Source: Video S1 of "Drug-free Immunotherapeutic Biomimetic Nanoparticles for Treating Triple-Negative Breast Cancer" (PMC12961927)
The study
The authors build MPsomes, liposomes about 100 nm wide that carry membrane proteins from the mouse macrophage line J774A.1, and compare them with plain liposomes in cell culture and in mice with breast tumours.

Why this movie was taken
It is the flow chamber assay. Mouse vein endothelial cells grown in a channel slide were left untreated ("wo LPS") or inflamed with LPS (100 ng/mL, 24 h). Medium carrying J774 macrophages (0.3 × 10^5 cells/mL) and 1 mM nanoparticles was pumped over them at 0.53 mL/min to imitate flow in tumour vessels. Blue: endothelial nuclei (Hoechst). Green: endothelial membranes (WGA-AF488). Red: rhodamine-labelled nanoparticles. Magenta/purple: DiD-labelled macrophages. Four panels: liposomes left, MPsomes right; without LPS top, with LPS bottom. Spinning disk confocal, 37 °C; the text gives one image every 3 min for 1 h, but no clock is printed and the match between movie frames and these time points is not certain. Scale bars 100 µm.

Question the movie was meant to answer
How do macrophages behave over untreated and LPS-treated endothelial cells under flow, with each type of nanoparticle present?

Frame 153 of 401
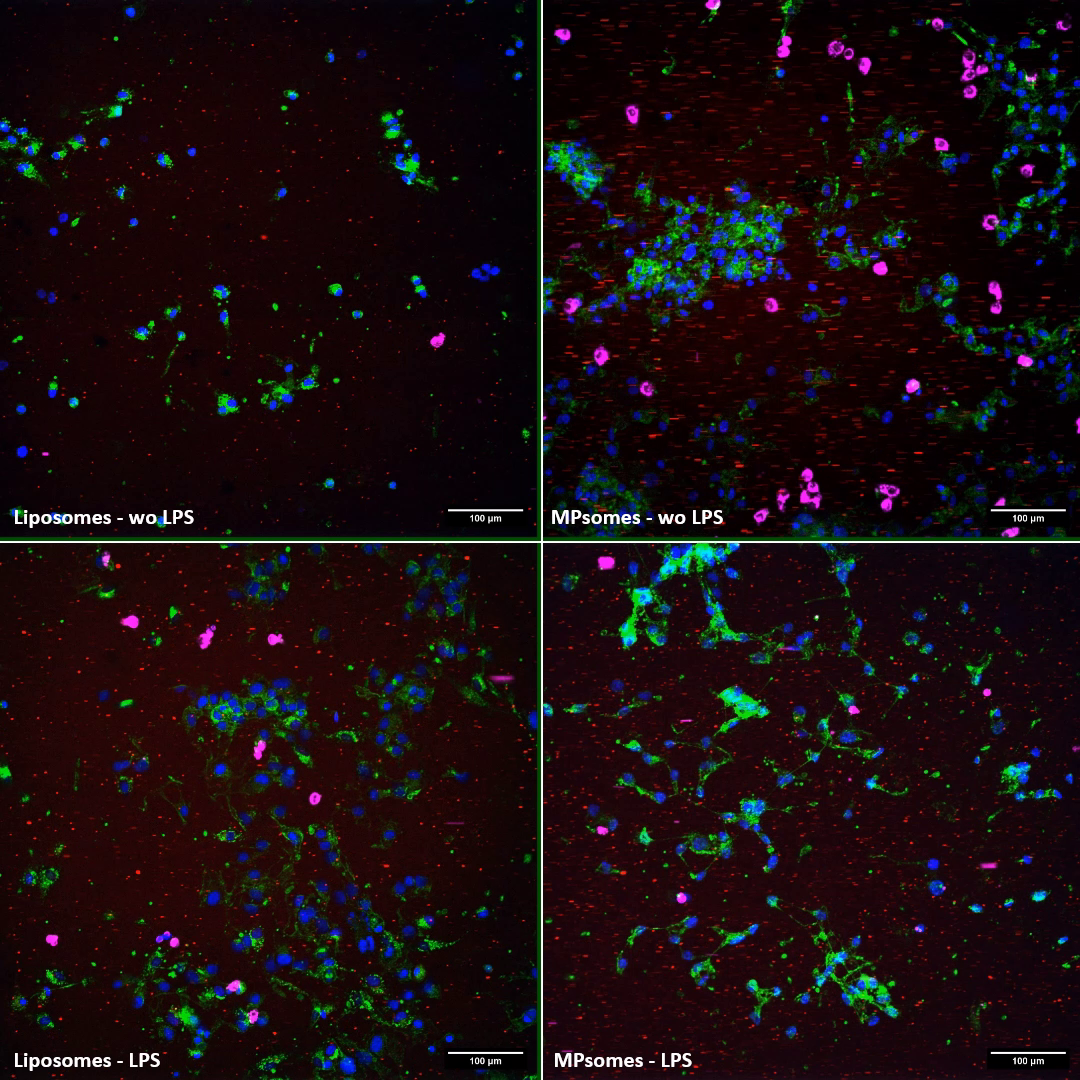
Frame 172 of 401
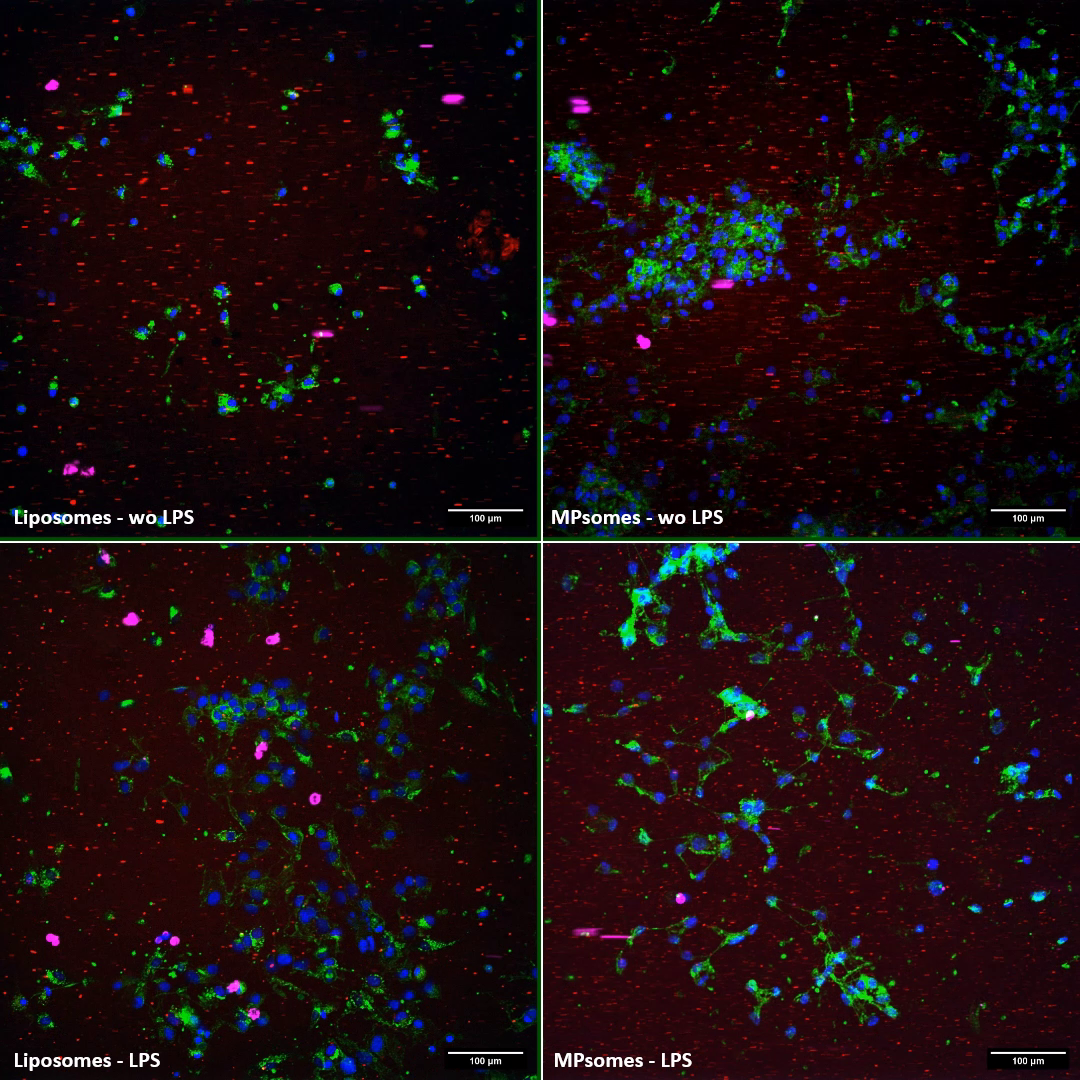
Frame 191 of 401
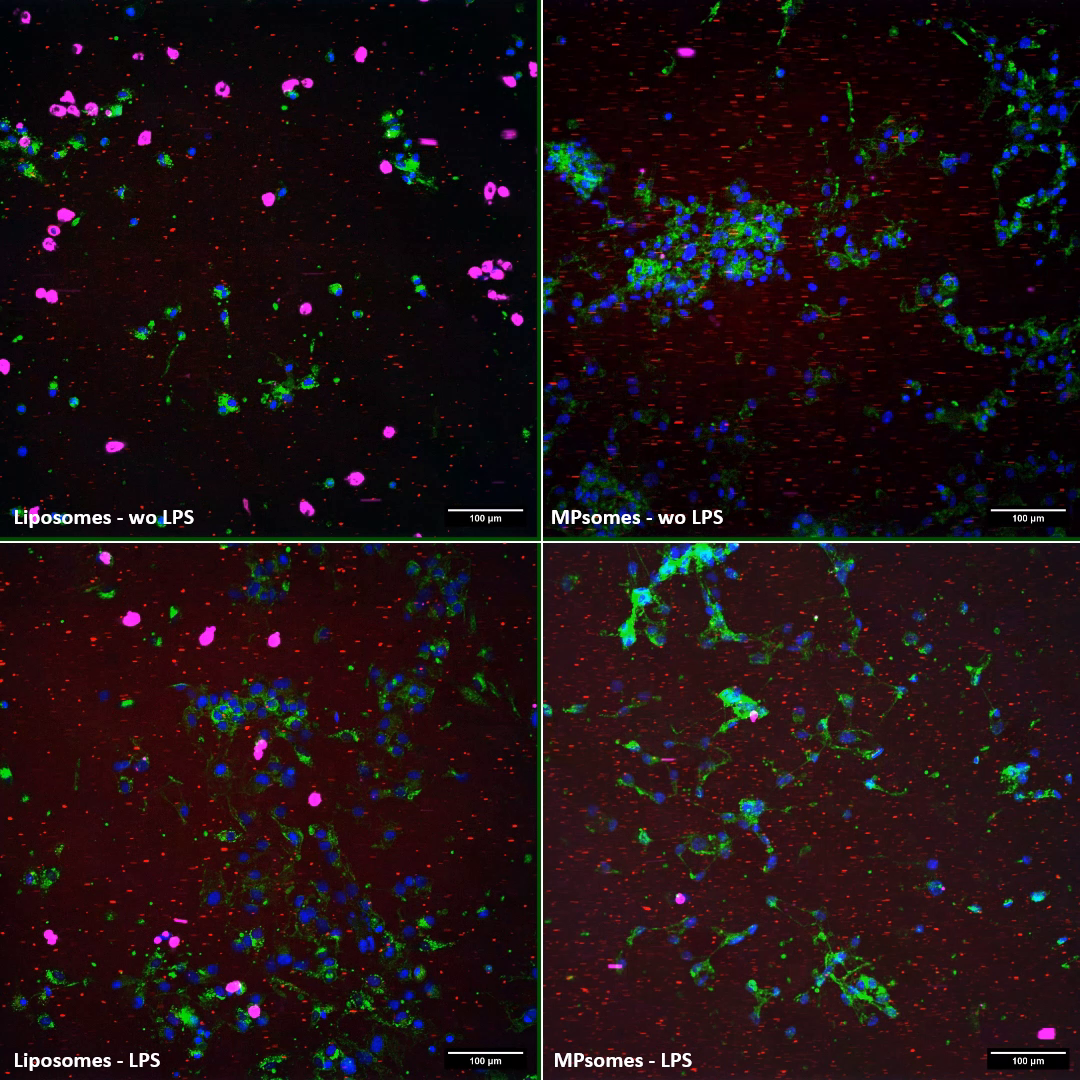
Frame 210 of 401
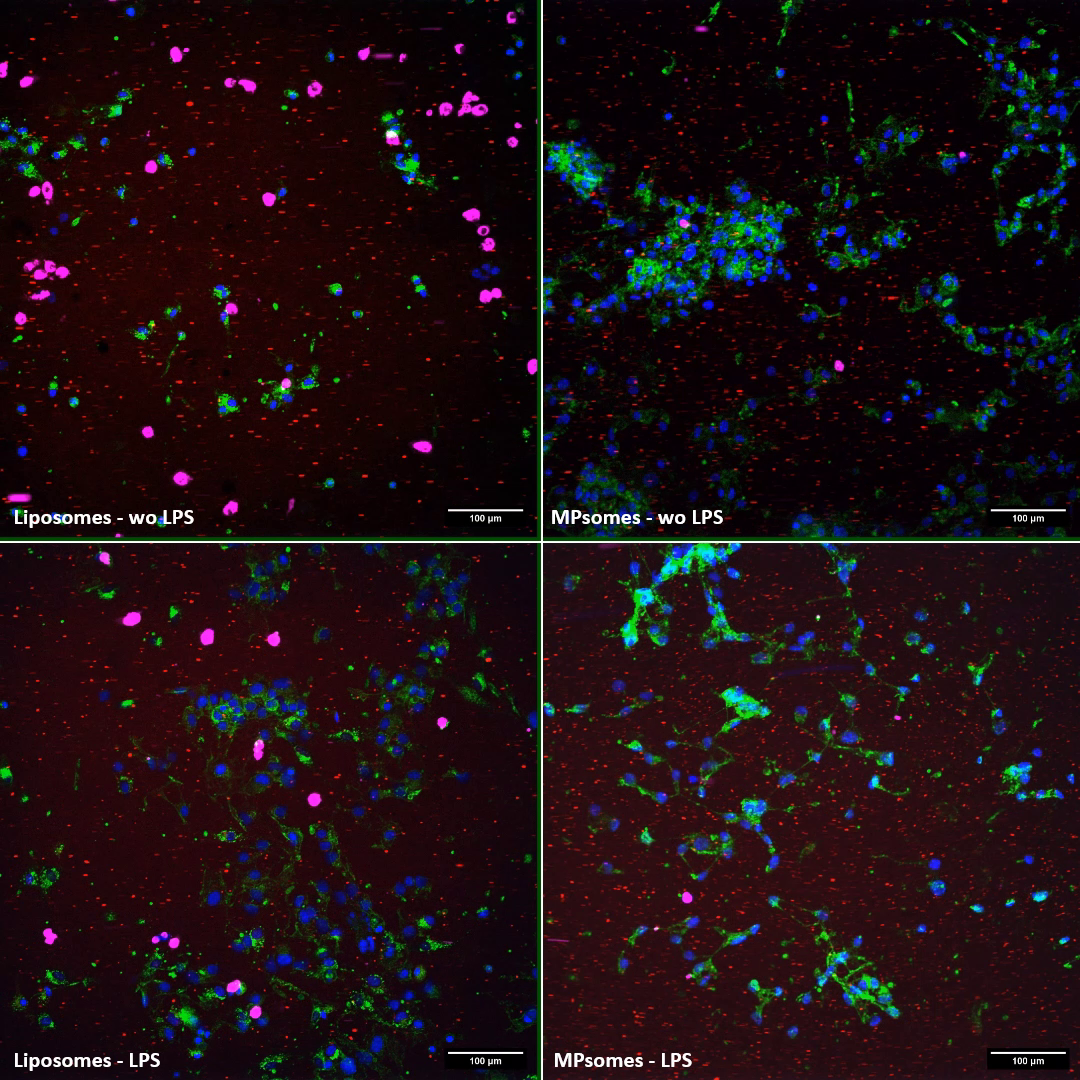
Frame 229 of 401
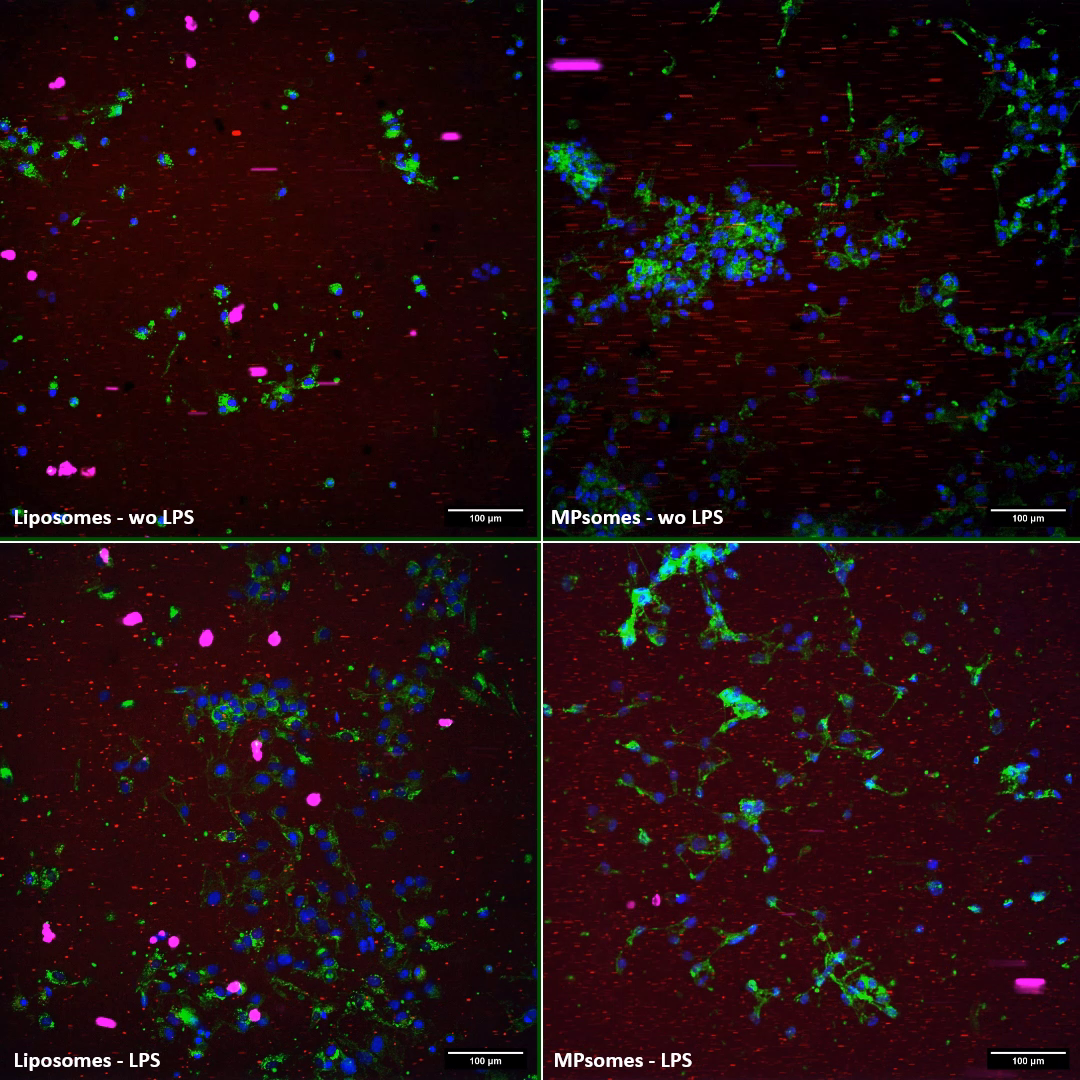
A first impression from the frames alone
Macrophages from other channels appear over this endothelium. Seen: the roughly thirty macrophages at frame 153 repeat the grouping and spacing of the liposome crowd at 115 after a quarter turn. Those at 324 repeat the LPS-liposome macrophages of frame 96 without rotation. Macrophages in separate channels cannot share a pattern by chance. Inference: DiD images crossed between conditions, so macrophage numbers with MPsomes and no LPS cannot be compared with liposomes from this movie.

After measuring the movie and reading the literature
Macrophage images recur across separate flow channels
At two of the movie's 21 time points, the macrophages drawn over the untreated MPsome channel are the same cells, in the same arrangement, as those in a liposome channel (once after a quarter turn), so this panel cannot be used to compare macrophage numbers.

The movie should show how many macrophages settle on untreated or inflamed endothelium beside liposomes or MPsomes. In the untreated MPsome channel the purple macrophage layer holds few cells in most images, yet 28 objects appear at frame 153 and ten at 324, each set gone 19 frames later. As biology this would be sudden adhesion and loss. It is not.

I compared the DiD layer of all four panels and 21 images in every quarter turn and mirror form. The frame-153 crowd is the untreated liposome crowd turned by 90 degrees: r=0.89 against frame 195 and 0.83 against 119, other orientations at or below 0.13. Of 22 cells clear of the printed labels, 22 and 20 fall on a liposome cell; with the same freedom to shift, chance gives at most 4. The frame-324 set is the LPS-liposome set, unrotated: 11 of 11 cells match, chance at most 2, and similarity peaks at the image shown from frame 96. Both matches named by the first reader hold, but they cover 2 of the panel's 21 images (153-171 and 324-342), not the whole range.

Nanoparticles and endothelium do not follow: red correlates at 0.02 or less (unrelated pairs up to 0.014) and green at about zero. So only DiD crossed over, which excludes a mislabelled panel or video compression. For 324 the origin is clear, since these cells stay in place through many LPS-liposome images and sit on that panel's nuclei. For 153 it is inferred. The image is not an exact copy of any liposome image shown, because some streaked objects differ, and the nuclear evidence is thin. A third source for both is possible.

Within panels, the MPsome no-LPS pattern of frame 5 also recurs turned or mirrored at 81, 309 and 385, and the liposome crowd mirrored at 214. The DiD layers of the two no-LPS panels are therefore not a faithful time record. How this came about is untested, and I draw no conclusion on intent.

The paper's text read, Figure 5, Figures S4-S6, and the full supplement text do not mention it. The plotted ratios are described as coming from washed slides, and Figure 5D uses another MPsome no-LPS field, so the main claim is neither supported nor refuted. The movie cannot be used to compare macrophage numbers between the no-LPS conditions. Raw DiD files would settle the cause.

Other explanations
(a) Chance resemblance: null max 4/22 and 2/11 cells, unrelated-pair r max 0.22. p<0.01.
(b) Fixed optical or detector pattern: would not turn, mirror, spare red and green, and be absent in the panel's other 20 images. p about 0.01.
(c) Video compression copying blocks between panels: cannot rotate a panel, and would carry red and green too. p<0.01.
(d) Whole panel mislabelled for those images: endothelium and nanoparticles stay those of the MPsome channel. p<0.01.
(e) Opposite direction, MPsome cells put into the liposome panels: for 324 very unlikely (p about 0.01; cells resident in the LPS-liposome panel); for 153, opposite direction or a third common source, p about 0.2.
(f) Real arrival and loss of macrophages on untreated endothelium: would need the same arrangement in separate slides. p<0.01.

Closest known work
PMC12961927 (source, opened): same data; the repeats are not reported in anything read.
PMC12921465 (opened by keyword) is the nearest experiment: rhodamine nanoparticles over LPS-treated endothelium in the same slide type. It differs in having no flowing DiD macrophages and no reused layer in the passages read.
PMC12505991 (opened by keyword, no hits for rotation or video): abstract treats image duplication in general and software screening; same kind of issue, not this movie.
PMC5639573, PMC5666161 (abstracts only): errata for duplicated still panels in other papers.
What is left as new is only the identification of this particular error, not biology.

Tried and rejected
A check returned no output; rerun at lower resolution. A check turned two pairs the wrong way (r 0.03); corrected by testing all 8 orientations. The red test of a check was contaminated by endothelium; replaced by a background-only test. The nulls of checks had less shift search than the matches; redone on equal terms, null max rose from 0.126 to 0.22 and from 3 to 4 cells (1 to 2 for the 324 set), with the conclusion unchanged. Liposomes wo LPS frame 328 as a source of 153: rejected, 1/22 cells, r<=0.09. Unrotated recurrences (LPS-liposome 62/328 r 0.95, 5/385 r 0.94; MPsome wo LPS frame 5 pattern at 100, 290 and 366) may partly be adherent cells and are not counted as proof; a streak at LPS-liposome frame 5 recurs at 385, but two objects of frame 24 do not recur at 366.

